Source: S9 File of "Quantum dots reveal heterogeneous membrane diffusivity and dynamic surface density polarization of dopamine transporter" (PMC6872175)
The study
The authors attach single quantum dots (Qdots) to dopamine transporter (DAT) proteins on the surface of live cultured cells and track them, to learn how DAT moves in the plasma membrane and how its motion relates to the local membrane landscape.

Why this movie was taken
It is one of two example movies following individual Qdot-tagged transporters together with the overall transporter distribution. The cells are live HEK-293T expressing RFP-HA-DAT (DAT fused to red fluorescent protein, with an HA tag). Red should be RFP-HA-DAT and the green spot a Qdot (emission 605 nm) bound to DAT; the caption does not state the colours or which probe linked the Qdot (a biotinylated cocaine-analogue ligand or anti-HA). Spinning disk confocal, 60x objective, single small crop, no drug treatment mentioned. Acquired at 10 Hz for 1 min (600 frames). No scale bar; if the paper's 0.22 µm per pixel applies, the field is about 8 µm wide.

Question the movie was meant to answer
How does a single Qdot-tagged DAT move over the cell surface during one minute, and does its motion vary with its position relative to the RFP-DAT signal?

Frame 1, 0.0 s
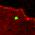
The dopamine transporter is a twelve-helix membrane protein that normally recaptures dopamine into neurons, driven by the Na⁺ and Cl⁻ gradients. HEK cells lack dopamine terminals, so here DAT sits in a generic plasma membrane. It can diffuse laterally there, and other work shows its motion can be slowed by cortical actin, lipid domains, membrane curvature or binding partners, and that it can also be endocytosed. RFP reports the whole DAT population, both surface and internal, while the Qdot, bound from outside, marks one transporter or a small cluster. The experiment asks whether that tagged DAT moves differently where DAT is enriched.

At the start, the cell fills the lower part of the field. RFP-DAT is dim over the cell body and brighter along its border, as expected where the membrane is seen edge-on, so brightness alone does not prove clustering. The border bulges into a blunt corner, probably a small protrusion or ruffle, and a compact RFP-DAT-rich spot lies beside its base; it could be a membrane fold, a cluster or a vesicle near the surface. The tagged DAT lies roughly 2 µm inside the border, over dim RFP, probably on the upper or lower membrane. Its mobility cannot yet be judged from one frame.

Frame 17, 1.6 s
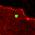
The tagged DAT is mobile and wanders laterally, probably by diffusing in the plasma membrane. It hardly moves at first, drifts roughly 0.4 µm away from the RFP-DAT-rich spot by 0.8 s, turns back, and then between 1.3 and 1.6 s shifts about 0.5 µm toward the cell border, ending near the base of the bulge. The RFP-DAT pattern does not change at all, so it may be a still reference image and cannot by itself rule out movement of the whole cell; the back-and-forth path is what argues against simple drift.

The reversal also argues against steady motor-driven transport. If the assumed scale holds, these steps suggest a diffusion coefficient of 0.05–0.07 µm²/s, plausible for a membrane protein held back by crowding and the cortical cytoskeleton. The last, larger shift could be escape from a loosely confined patch, but ordinary random steps also vary this much. The transporter has stayed over dim RFP, so its behaviour in DAT-rich membrane remains untested.

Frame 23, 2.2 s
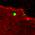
The tagged DAT keeps wandering in the membrane, probably by diffusion, now toward the border beside the bulge and away from the RFP-DAT-rich spot. It jitters within about 0.2 µm until 2.0 s, then shifts roughly 0.3 µm in the next 0.1 s and a little further by 2.2 s, about 0.6 µm in all. The changes of direction do not look like a drifting cell, although the unchanging RFP pattern cannot test this.

This pause and step recalls the earlier one, as would happen if the transporter were briefly held by cortical-actin fences or crowded neighbours and then slipped free. Two such episodes are too few to tell this from chance runs in free diffusion. The net shift alone would give about 0.13 µm²/s, but the steps taken together give about 0.06–0.07 µm²/s, and diffusion at that rate occasionally produces steps of 0.3 µm, so no escape needs to be invoked.

The pale side of the Qdot is its own light spilling across the displayed channels, including one that carries no label, so it does not show DAT enrichment. The transporter is still over dim RFP.

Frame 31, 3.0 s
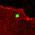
The tagged DAT keeps diffusing through the membrane and has reached the inner base of the bulge. It shifts about 0.7 µm in 0.8 s, now back toward the RFP-DAT-rich spot.

The path advances until about 2.6 s, doubles back by roughly 0.2 µm, then takes one of its largest steps, about 0.3 µm, with a further 0.2 µm by 2.9 s, and slows. Small moves continue between the larger ones, with no clear pause, which weakens the earlier picture of brief trapping and release. Simple diffusion near 0.07 µm²/s accounts for these steps, and the backward step again argues against motor-driven transport.

The transporter now lies within about 1 µm of the RFP-DAT-rich band running along the base of the bulge, probably a membrane fold or edge, but has not clearly entered it. Its pale tint at 2.5 s fades again, so it is probably spill of Qdot light and not a gain in DAT.

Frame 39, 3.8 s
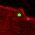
The tagged DAT is moving from the inner base of the bulge into the bulge itself, probably still by lateral diffusion. It shifts less than 0.2 µm until about 3.3 s, then takes several small steps of about 0.2 µm or less in roughly the same direction, ending about 0.5 µm from its start. The RFP-DAT outline is unchanged, but because it may be a still reference it cannot exclude that the bulge itself moved slightly.

The net shift still fits about 0.07 µm²/s. The run of about 1 µm/s is too fast for typical actin-driven membrane flow. Motor transport of an internalized vesicle could reach that speed, but a short chance run is simpler given the earlier reversals.

The transporter passes alongside the RFP-DAT-rich band at the bulge's base without entering it. Its distance from the brightest spot falls only from about 2.5 to 2.2 µm, so DAT-rich membrane is still untested. The bulge's flank looks brighter by 3.8 s, but the dark rim around the Qdot suggests image processing, so local DAT density there is uncertain.

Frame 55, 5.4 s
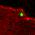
The tagged DAT slows for a moment inside the bulge, then moves toward the bulge's outer flank. It drifts about 0.3 µm outward by 4.2 s, stays within roughly 0.2 µm until about 5.0 s, when diffusion at 0.07 µm²/s would typically carry it about 0.5 µm, and then shifts about 0.35 µm outward by 5.4 s.

This is the longest quiet spell so far, so it revives the idea of temporary confinement that the steady small steps before 3 s had weakened. Cortical actin supporting the bulge, or its curved membrane, could hold the transporter briefly. A chance slow stretch of ordinary diffusion is not unlikely at this length, and movement along the optical axis on sloping membrane could look the same. Steps and net shift over the interval suggest about 0.02–0.04 µm²/s.

The transporter is now about 0.6 µm short of the outer flank and not yet on its RFP-DAT edge, so the slowing cannot be linked to that membrane.

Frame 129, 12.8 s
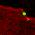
The tagged DAT stays mobile inside the bulge, then reaches the outer flank and is held there, the strongest sign of confinement so far. After 5.4 s it edges outward, swings about 0.5 µm back inward by 6.2 s, and travels about 0.9 µm outward to the flank by 7.9 s. That motion is again near 0.07 µm²/s, so the quiet spell near 5 s was not a lasting slowdown. From 7.9 to 12.8 s it stays within roughly 0.15 µm at about 0.005 µm²/s, when free diffusion at 0.07 µm²/s would typically carry it about 1.2 µm.

At this steep edge, movement along the optical axis could be hidden. Movement along the border stays visible, however, and it has also dropped about tenfold, so projection alone does not explain the hold. Cortical actin, a binding partner or membrane curvature could contribute; in other HEK cells DAT is enriched at strongly curved edges and filopodia (PMC5511133).

The Qdot goes dark for one 0.1 s exposure at 6.5 s and reappears close by, as a single blinking Qdot would. The membrane left visible shows no bright RFP-DAT cluster travelling with it. The flank's RFP-DAT edge was visible before the transporter arrived, so it now lies on edge-on, DAT-containing membrane. The brightest spot is still over 1 µm away.

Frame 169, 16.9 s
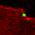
The tagged DAT stays confined at the bulge's outer flank for most of this interval, then begins a small move along the flank toward the base. It remains within roughly 0.15 µm through 16.2 s, extending the hold to about 8 s, when free diffusion at 0.07 µm²/s would typically carry it about 1.5 µm. This strengthens the case for local restraint, probably by cortical actin, curvature or a binding partner, although immobilization and confinement in a very small patch look alike here.

The Qdot dims partly for a single exposure at 14.8 s and recovers at once in the same place. That fits partial blinking, which is common for single Qdots, and is too brief for a convincing excursion out of focus.

By 16.9 s the transporter has shifted about 0.15 µm further, too little to call an escape. The Qdot's tint varies while it hardly moves, so the tint does not report local DAT; its position on the flank's RFP-DAT edge does not depend on that. The brightest RFP-DAT spot remains over 1 µm away.

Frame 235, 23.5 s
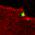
The tagged DAT remains held on the bulge's outer flank for most of this interval, then shifts back into the bulge, so it is tightly restrained but not rigidly fixed. It creeps about 0.2 µm toward the base by about 21 s, stays nearby through 22.4 s, then moves roughly 0.3–0.4 µm inward by 23.5 s, about half of it in the last 0.1 s.

The hold has lasted about 14 s within roughly 0.25 µm of one place, when free diffusion at 0.07 µm²/s would typically carry it about 2 µm. Most of the residual movement runs along the flank, with little across it. Slow creep favours a small corral or a flexible actin tether over immobilization, though shifting membrane at the flank could also carry it, and the unchanging RFP pattern cannot exclude that. The inward move may be the start of release.

The Qdot signal weakens and contracts for one exposure around 21.3 s, then recovers, as with partial blinking. The transporter came within about 1 µm of the brightest RFP-DAT spot but turned away without entering it.

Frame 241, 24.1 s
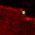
The tagged DAT jumps to a new place on the bulge's outer flank, nearer the tip, and does not return to the site it held for so long. It moves about 0.4 µm within 0.1 s, outward and toward the tip, then stays within roughly 0.1 µm through 24.1 s. The inward position at 23.5 s lasted only a moment, so it looks like part of this relocation, not the start of a release into the bulge.

Diffusion at 0.07 µm²/s would typically carry the transporter about 0.17 µm in 0.1 s, so this is an unusually large step, especially after such slow motion on the flank. It would fit escape from one small corral or binding site followed by capture in the next, with the flank's curvature or cortical actin restraining it at both. A single jump could also be chance, and a small shift of the flank itself cannot be excluded. Because it lands about 0.4 µm from its earlier site, an elastic pull back to that site does not explain it.

The transporter ends farther from the brightest RFP-DAT spot, about 1.7 µm away.

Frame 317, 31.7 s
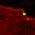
The tagged DAT is not pinned where it stopped. It shuttles slowly along the bulge's outer flank, which favours an elongated confinement zone over the tight hold at 24.1 s. It moves about 0.3 µm toward the tip by 25.4 s, reverses and drifts about 0.6 µm toward the base by 29.2 s, then steps back and forth by about 0.2 µm. Sideways it stays within about 0.15 µm, so its path follows the flank's RFP-DAT edge closely.

Free diffusion at 0.07 µm²/s would typically carry it about 1.5 µm in this time, and the steps suggest only about 0.014 µm²/s along the flank. Membrane seen nearly edge-on would produce this narrow track, hiding motion along the optical axis. Projection does not slow movement along the flank itself, so cortical actin, curvature or a binding partner probably adds restraint.

The Qdot blinks at 25.5 and 28.0 s, each for a single exposure. The membrane it leaves visible carries the thin RFP-DAT edge but no bright DAT-rich patch, so the transporter is slow here without a visible cluster beneath it. The Qdot's tint differs between 29.2 and 31.7 s at almost the same position, so it is a poor guide to local DAT density. The transporter ends about 1.4 µm from the brightest RFP-DAT spot.

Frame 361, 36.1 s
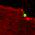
The tagged DAT rests on the bulge's outer flank, then slides toward the base, another pause-and-shift within the slow, elongated track along this edge. It stays within roughly 0.1 µm until 34.6 s, then moves about 0.25–0.3 µm by 36.1 s. Free diffusion at 0.07 µm²/s would typically carry it about 0.9 µm during that rest. Along the flank its steps give only about 0.005 µm²/s here, slower than the 0.014 µm²/s just before, so this is probably continued restrained diffusion and not release. Cortical actin or curvature could cause the restraint, with some motion across the flank hidden along the optical axis.

At 35.4 s the pale part of the Qdot signal lies on the base side, but similar asymmetry appears while it rests, and the tint comes from the Qdot's own light, so it says nothing about local DAT.

The transporter is now about 1.1 µm from the brightest RFP-DAT spot, near the edge of its band. It had come this close at about 21 s and turned back, so approach alone does not show attraction or capture.

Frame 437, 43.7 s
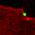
The tagged DAT is held near the base of the bulge's outer flank, without crossing into the RFP-DAT-rich band beside it. It hovers for about 1.5 s, sidesteps 0.15–0.2 µm into the bulge between about 37.6 and 39 s, returns to the flank, and then creeps back toward the tip, only about 0.2 µm along the flank in 7.6 s. Even the slow 0.01–0.02 µm²/s estimated earlier would typically carry it about 0.4–0.5 µm along a narrow track, so restraint has probably tightened again, to about 0.003 µm²/s along the flank. Cortical actin, a binding partner or curvature where the flank meets the cell body could hold it, though a chance quiet stretch remains possible.

The sidestep shows that the transporter can briefly leave the line of the edge, either over the upper or lower membrane of the bulge or with a small movement of the flank itself. It comes back to the same line.

The transporter is now about 1.25 µm from the brightest RFP-DAT spot, its second close approach without entry. Whether the band excludes it cannot be judged from two approaches.

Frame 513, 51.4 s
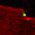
The tagged DAT resumes slow shuttling along the bulge's outer flank near its base, so the tightening I suggested at 43.7 s now looks more like a quiet stretch. It moves about 0.3 µm toward the base by 45.1 s, creeps back about 0.45 µm toward the tip by 48.9 s, then returns about 0.25 µm baseward, ending roughly 0.1 µm from its start. It twice leans about 0.2 µm into the bulge, near 47 and 51 s, and returns each time.

These steps again give about 0.01–0.02 µm²/s along the track. That slow diffusion alone could account for its range along the flank since about 24 s, so no firm barrier along the flank is needed. Its low mobility still needs explaining, probably by cortical actin, curvature or a binding partner.

The transporter came within about 1 µm of the brightest RFP-DAT spot at 45.1 s, a third approach without visible entry. The Qdot blinks at 46.8 s and again, almost completely, at 47.7 s. The flank then shows its thin RFP-DAT edge with no bright patch at the transporter's place, so the slow motion does not depend on a visible DAT cluster beneath it.

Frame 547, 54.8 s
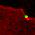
The tagged DAT continues its restrained diffusion along the bulge's outer flank but now travels farther baseward, reaching the margin of the RFP-DAT-rich band for the first time. It backs about 0.25 µm toward the tip by 52.5 s, reverses, and covers about 0.8 µm toward the base by 54.8 s, pausing briefly near 54 s. The brightest RFP-DAT spot keeps its place, now only about 0.7 µm away.

These steps suggest about 0.04 µm²/s along the track, faster than my recent 0.01–0.02, so restraint varies or the run is partly chance. The pause and reversal argue against directed transport. Nothing seen along the flank has acted as a lasting barrier or shows the band excluding DAT.

The faint RFP line between tip and transporter fits edge-on flank membrane, supporting a narrow projected track. The Qdot's lower edge meets the band, but blur makes contact uncertain; its centre has not entered, so capture remains untested.

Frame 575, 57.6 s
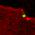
The tagged DAT turns away from the RFP-DAT-rich band instead of being captured at its margin. It backs about 0.35 µm up the flank by 56.2 s, slips slightly baseward, and lingers within about 1 µm of the brightest spot until 57.1 s. It then steps about 0.3 µm inward toward the cell body and stays there through 57.6 s, ending about 1.1–1.2 µm from that spot. Along the flank these steps again give 0.01–0.02 µm²/s, so the faster run before 54.8 s was probably a chance stretch or a brief easing of restraint.

The inward step takes the transporter off the inner edge of its narrow track. It may be moving onto the upper or lower membrane of the bulge, where motion is less hidden along the optical axis, or this may be ordinary sideways wandering like the earlier leans.

At the margin the transporter slowed no more than elsewhere on the flank, so nearness to the DAT-rich band brought no extra holding that can be seen. One visit cannot distinguish exclusion from chance.

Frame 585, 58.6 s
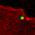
The tagged DAT leaves its narrow track along the bulge's flank and moves inward over the bulge's base, its first clear release in many seconds. It jitters back and forth by about 0.2–0.3 µm until 58.1 s, then heads inward and toward the cell body, with the largest step, about 0.27 µm, just before 58.6 s. The net shift is about 0.6 µm. Both the steps and the net shift suggest 0.07–0.1 µm²/s, close to the mobility in the first seconds, though 1 s is a short sample.

The flank's RFP edge now stands apart from the Qdot, so it is DAT-containing membrane in its own right. This supports the idea at 57.6 s that the transporter is passing onto the upper or lower membrane. Regained mobility there fits either weaker restraint or motion no longer hidden along the optical axis. It ends about 1.3–1.4 µm from the brightest RFP-DAT spot, over dim RFP again.

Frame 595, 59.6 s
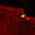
The tagged DAT turns back toward the bulge's flank but is still inside the bulge's base, so the release seen at 58.6 s has slowed without being undone. It reaches its innermost point near 58.7 s, moves about 0.25 µm toward the tip by 59.1 s, stays nearly still through 59.4 s, then shifts about 0.25 µm further toward the tip and flank. It remains about 0.45 µm inside the narrow track it followed before. These steps suggest about 0.04 µm²/s, between the fast early motion and the slow flank motion. The brightest RFP-DAT spot is about 1.3 µm away.

Over the minute, the transporter probably diffuses with varying restraint, faster over dim RFP, both early and now, and slower along the flank. Cortical actin, curvature or a binding partner could restrain it there; hidden motion along the optical axis can narrow the track but cannot slow movement along it. It repeatedly approaches the brightest DAT-rich membrane without its centre visibly entering, so slowing does not require residence there. One trajectory cannot establish whether that membrane excludes DAT or would slow it.

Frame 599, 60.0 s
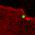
The tagged DAT is still wandering over the base of the bulge, close to the flank but not back on the narrow track it followed for most of the minute. It shifts slightly toward the tip by 59.7 s, then reverses and takes small steps toward the base, ending about 0.2 µm from where it began. Steps and net shift suggest roughly 0.02–0.04 µm²/s, although 0.4 s is short and localization error contributes.

By 60.0 s the flank's RFP-DAT edge can be seen running from the tip past the outer side of the Qdot, which lies about 0.4 µm inside the former track. The transporter is therefore probably still on the upper or lower membrane of the bulge, near that edge, and the release that began around 57 s has lasted about 3 s. Whether it would have rejoined the edge cannot be told. The RFP-rich spot looks broader at 60.0 s, but one frame cannot show DAT redistribution. The movie ends with the transporter about 1.2 µm from that spot, its centre still outside the band.

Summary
DAT can diffuse laterally in the plasma membrane, while the cortex, membrane shape and binding partners can restrain it. Here a Qdot marks one DAT or a small cluster, and RFP shows the whole DAT population. The Qdot blinks, as expected of a single dot. Distances assume 0.22 µm per pixel.

From 0 to 7.9 s, the tagged DAT wanders from dim RFP over the cell body into a bulge of the cell border and across it, at about 0.06–0.07 µm²/s, with reversals that argue against motor transport. A quiet spell near 5 s is within chance. On reaching the outer flank at 7.9 s it slows about tenfold and stays near one place for 14–15 s. At 23.5 s it relocates by about 0.4 µm toward the tip, then shuttles along the flank until about 57 s, at 0.003–0.015 µm²/s along the edge except for a faster run (about 0.04) before 54.8 s. That run brings it closest to the brightest RFP-DAT spot, 0.6–0.7 µm, before it turns away. From about 57 s it leaves the track inward, moves faster again at about 0.05 µm²/s, and is still inside the bulge's base at the end.

The RFP-DAT picture shows no movement or fading over the minute, so it may be a still reference and cannot exclude cell movement. The track nevertheless follows that picture's flank closely for nearly 50 s, so large movement of the edge is unlikely.

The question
Yes for this one transporter: its motion varies with position. It is fast over dim RFP (0–7.9 s, and again after about 57 s) and slow along the flank (7.9–57 s). While slow it stays on a line only about 0.06 µm wide (standard deviation) that matches the flank's RFP-DAT edge. Edge-on viewing can narrow the track, but it cannot slow movement along the edge, which falls about fourfold or more, so real restraint is likely. The slowing follows the edge, not RFP brightness: the centre never visibly enters the brightest spot, and during blinks (25.5, 28.0, 46.8 and 47.7 s) the flank shows no bright DAT patch beneath the transporter. Whether DAT-rich membrane slows or excludes DAT is not answered. The companion movie from the same study shows a similar contrast, with a Qdot at the cell border holding nearly still while another roams over the cell.

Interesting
1. The cell edge, not a visible DAT cluster, goes with slow motion. In other HEK cells DAT is enriched at edges and filopodia, where the membrane is strongly curved (PMC5511133), so curvature could retain it; cortical actin or a binding partner could too. I am fairly sure of the slowing and unsure of the cause. Three-dimensional tracking, with actin disruption and with the DAT mutants that do not concentrate in filopodia, would separate these.

2. After a 15 s hold the transporter relocates at 23.5 s, including a 0.4 µm step in 0.1 s, and stops at a new site on the same flank. Hopping between corrals or binding sites would look like this, and so could chance. Confidence is low. Faster tracking of many transporters at cell edges would show whether such jumps have a preferred length.

3. The release after about 57 s restores much of the early mobility within 0.5 µm of the slow track, so the restraint seems local and reversible. Only 3 s are seen, so confidence is moderate. Tracking more transporters on and off the edge, with RFP refreshed at every time point, would test it and also show whether the flank itself moves.

